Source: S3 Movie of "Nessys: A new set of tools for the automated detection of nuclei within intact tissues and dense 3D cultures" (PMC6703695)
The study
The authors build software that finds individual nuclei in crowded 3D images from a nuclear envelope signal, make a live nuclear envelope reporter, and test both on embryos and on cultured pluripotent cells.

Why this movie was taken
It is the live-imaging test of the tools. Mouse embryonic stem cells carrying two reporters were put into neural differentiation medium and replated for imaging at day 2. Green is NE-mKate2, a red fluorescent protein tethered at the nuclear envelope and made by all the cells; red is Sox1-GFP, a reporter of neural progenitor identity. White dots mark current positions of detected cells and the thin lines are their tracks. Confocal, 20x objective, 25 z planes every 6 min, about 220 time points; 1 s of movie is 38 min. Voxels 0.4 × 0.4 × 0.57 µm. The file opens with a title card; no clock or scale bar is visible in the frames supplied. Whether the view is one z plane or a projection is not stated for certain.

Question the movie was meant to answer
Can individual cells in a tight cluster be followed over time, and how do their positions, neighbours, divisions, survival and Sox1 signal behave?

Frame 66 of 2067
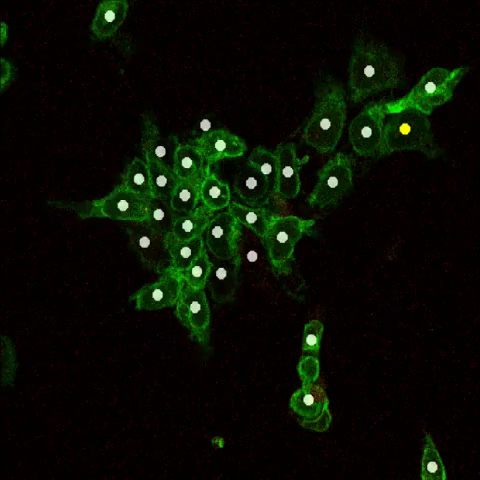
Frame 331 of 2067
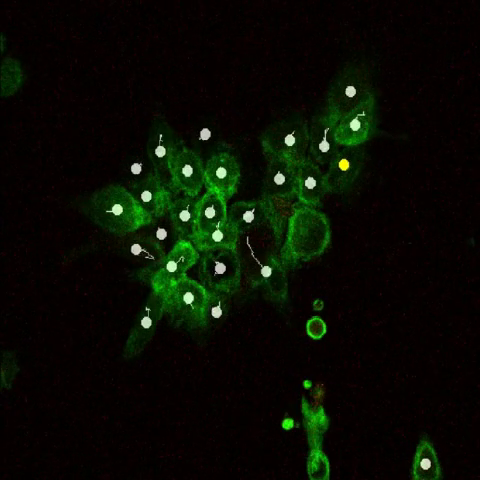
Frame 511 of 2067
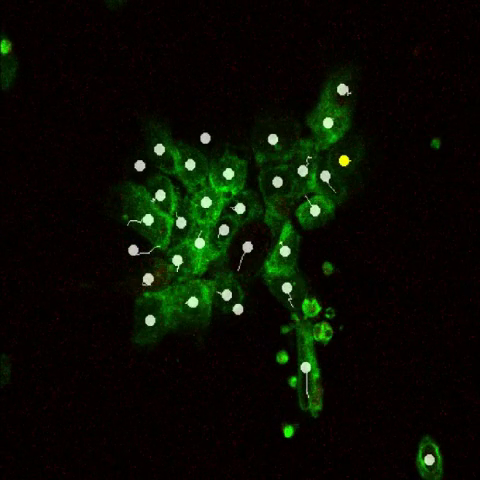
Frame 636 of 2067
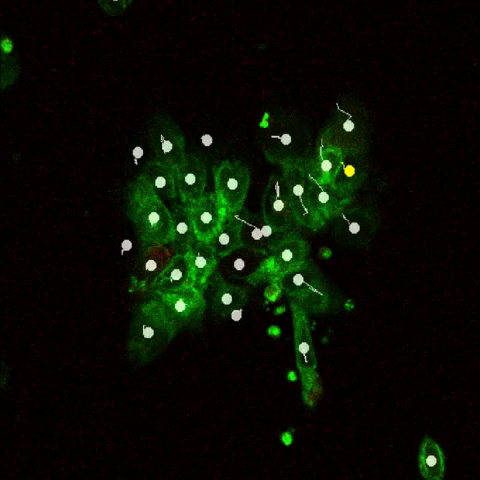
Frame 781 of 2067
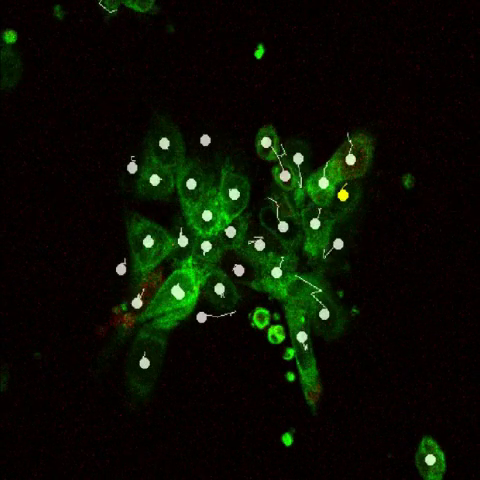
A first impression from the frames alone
Sox1-positive cells seem to arise from the initially separate loose group, not the compact colony. Seen: at the start, a spread, loosely packed group lies beside a compact colony, and it gathers inward by about frame 331. The sustained Sox1-GFP at 781, 1061, 1421 and 2066 occupies the flank formed by that group, while the compact colony stays near background. Inference: commitment may follow a cell's earlier packing, substrate contact or ancestry rather than its position when GFP appears. Low density and cell-matrix adhesion are plausible influences. The notes discuss clustering and compaction but do not link the positive flank to this starting condition. One colony cannot separate history from chance or shared lineage.

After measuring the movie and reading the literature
Surviving neural-marker cells trace to the loose group
In one movie of one colony, the three cells clearly carrying the neural marker at the end most likely descend from two or three cells of a spread-out group of six, but a cell in the tight colony also switched the marker on and then died, so the starting group is not shown to be the cause.

What this movie cannot show comes first. There is one colony, no ancestry before the first frame and no perturbation. Neither other movie shows live differentiation. The cause of the pattern is therefore untested.

What is seen: six flattened, well-spaced cells lie beside a compact group of 24. The loose cells draw inward over the first hours and become the right flank. At the end, 3 of 35 tracked cells stand clearly above background, one is doubtful, and all compact-side cells are at background after bleed-through correction. Backtracking the authors' own overlaid dots puts all three positives in the loose group in 8 of 9 linker settings; the ninth sends two of them to a junction cell. The exact founder of each is less certain, because dots overlap around a division. So at most three of six loose founders, all mutual neighbours, supply the surviving positives.

The stronger claim, that the compact colony makes no Sox1-positive cell, fails: 1 of 24 compact founders, at the lower-left margin, became as bright as the first flank cell over the same hours (median 20 against 16), then fragmented. Part of the final contrast is survival.

Is starting packing the reason? Counting founders as independent looks persuasive (3/6 against 1/24, p = 0.018), but the founders are adjacent. Any contiguous trio falls wholly in the loose group in 15 of 205 cases, and the comparison was chosen after the outcome. Positive founders were more widely spaced early, not at about the onset of GFP, which fits a history effect. Yet the first flank positive was still the loosest cell 0.8 h before threshold, loose founders 5 and 13 stayed at background, and the most isolated cell never became clearly positive. Looseness was not sufficient, and past and recent position cannot be separated. I favour, by inference, a few predisposed and possibly related founders.

The source paper shows the flank patch (Fig 7B) and reports that sister branches agree in Sox1 identity, suggesting decisions generations earlier. In the text, Fig 6, Fig 7 and S1 Text passages I read, it does not link Sox1 to starting group. The nearest paper opened, PMC3865744, already shows that blocking E-cadherin early hastens Sox1-GFP; PMC11385471 traces SOX1 sub-branches to common ancestors. What is left is one backtracked example.

The decisive test is separately labelled clones plated at set spacing, then merged, across many colonies.

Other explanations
1. LOOSE EARLY PACKING, low cell-cell adhesion or more substrate contact favours Sox1 (about 20%). For: positive founders 1, 2, 3, 23 rank 2, 1, 5, 11 of 30 in spacing at t4 (p = 0.003, post hoc, not independent); no separation at t66-72 (p = 0.36-0.64). E-cadherin blockade is known to hasten Sox1-GFP. Against: loose founders 5 and 13 stayed at background; the most isolated cell, 32 (197 px), never became clearly positive before it was lost at t159: its reading fell from about 11 to 4. Cell 1 was still the loosest of 29 at t58, 0.8 h before threshold, so past and recent position are not separated. Adhesion and substrate contact: untested.

2. EDGE POSITION (about 10%). For: cells 1, 2, 23 lie at free margins by eye. Against: many marginal cells stayed negative; cell 3 is not plainly outermost. Not quantified.

3. SELECTIVE LOSS as the main cause (about 5%). For: the one compact-colony positive died. Against: a flank positive was lost too.

4. ARTEFACT or mistracking (about 10%). Bleed-through is small. Against my reading: 1 of 9 settings sends two of three positives to junction cell 10. If the view is a single plane, faint GFP out of plane could be missed.

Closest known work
NEAREST: PMC3865744 (opened, passages). Sox1-GFP ES cells in neural conditions: cells failing to become positive keep E-cadherin, and blocking E-cadherin adhesion for the first 48 h gives earlier, more uniform Sox1-GFP. Same: weaker early adhesion favours Sox1, there shown by perturbation. Differs: populations, no backtracking. Left as new here: only the backtracking of one merging group in one colony.

PMC11385471 (opened, passages): SOX1+ cells fill colony sub-branches traced to common-ancestor 'Decision Cells'. Same: clonal patches from early decisions. Differs: retinoic acid; also reports 28 discordant sister pairs; no starting packing in the passages read.

PMC9857087 (opened, passages): EpiSC colony edges on fibronectin differentiate and contact the surface better. Differs: Sox2 loss in self-renewal medium, not Sox1 tracking.

PMC4585749 (abstract only): live imaging of human ES colonies; edge cells differentiate first and stay at the perimeter. Not neural-specific.

PMC2121127 (abstract opening only): plating density affects neurogenesis.

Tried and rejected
Founder count of 26 compact cells: wrong, corrected to 24 and p values rerun. Independent-founder significance: not relied on, since a contiguity-aware check gives 7.3%. Linking without a colour constraint: swapped the yellow lineage with cells 3 and 5, redone. Yellow-dot red readings: discarded. Bleed-through as the source: rejected. Cells 42 and 49 as positives: rejected as probable spill. 'Compact colony never turns on Sox1': rejected, cell 23. History cleanly separated from position: rejected.

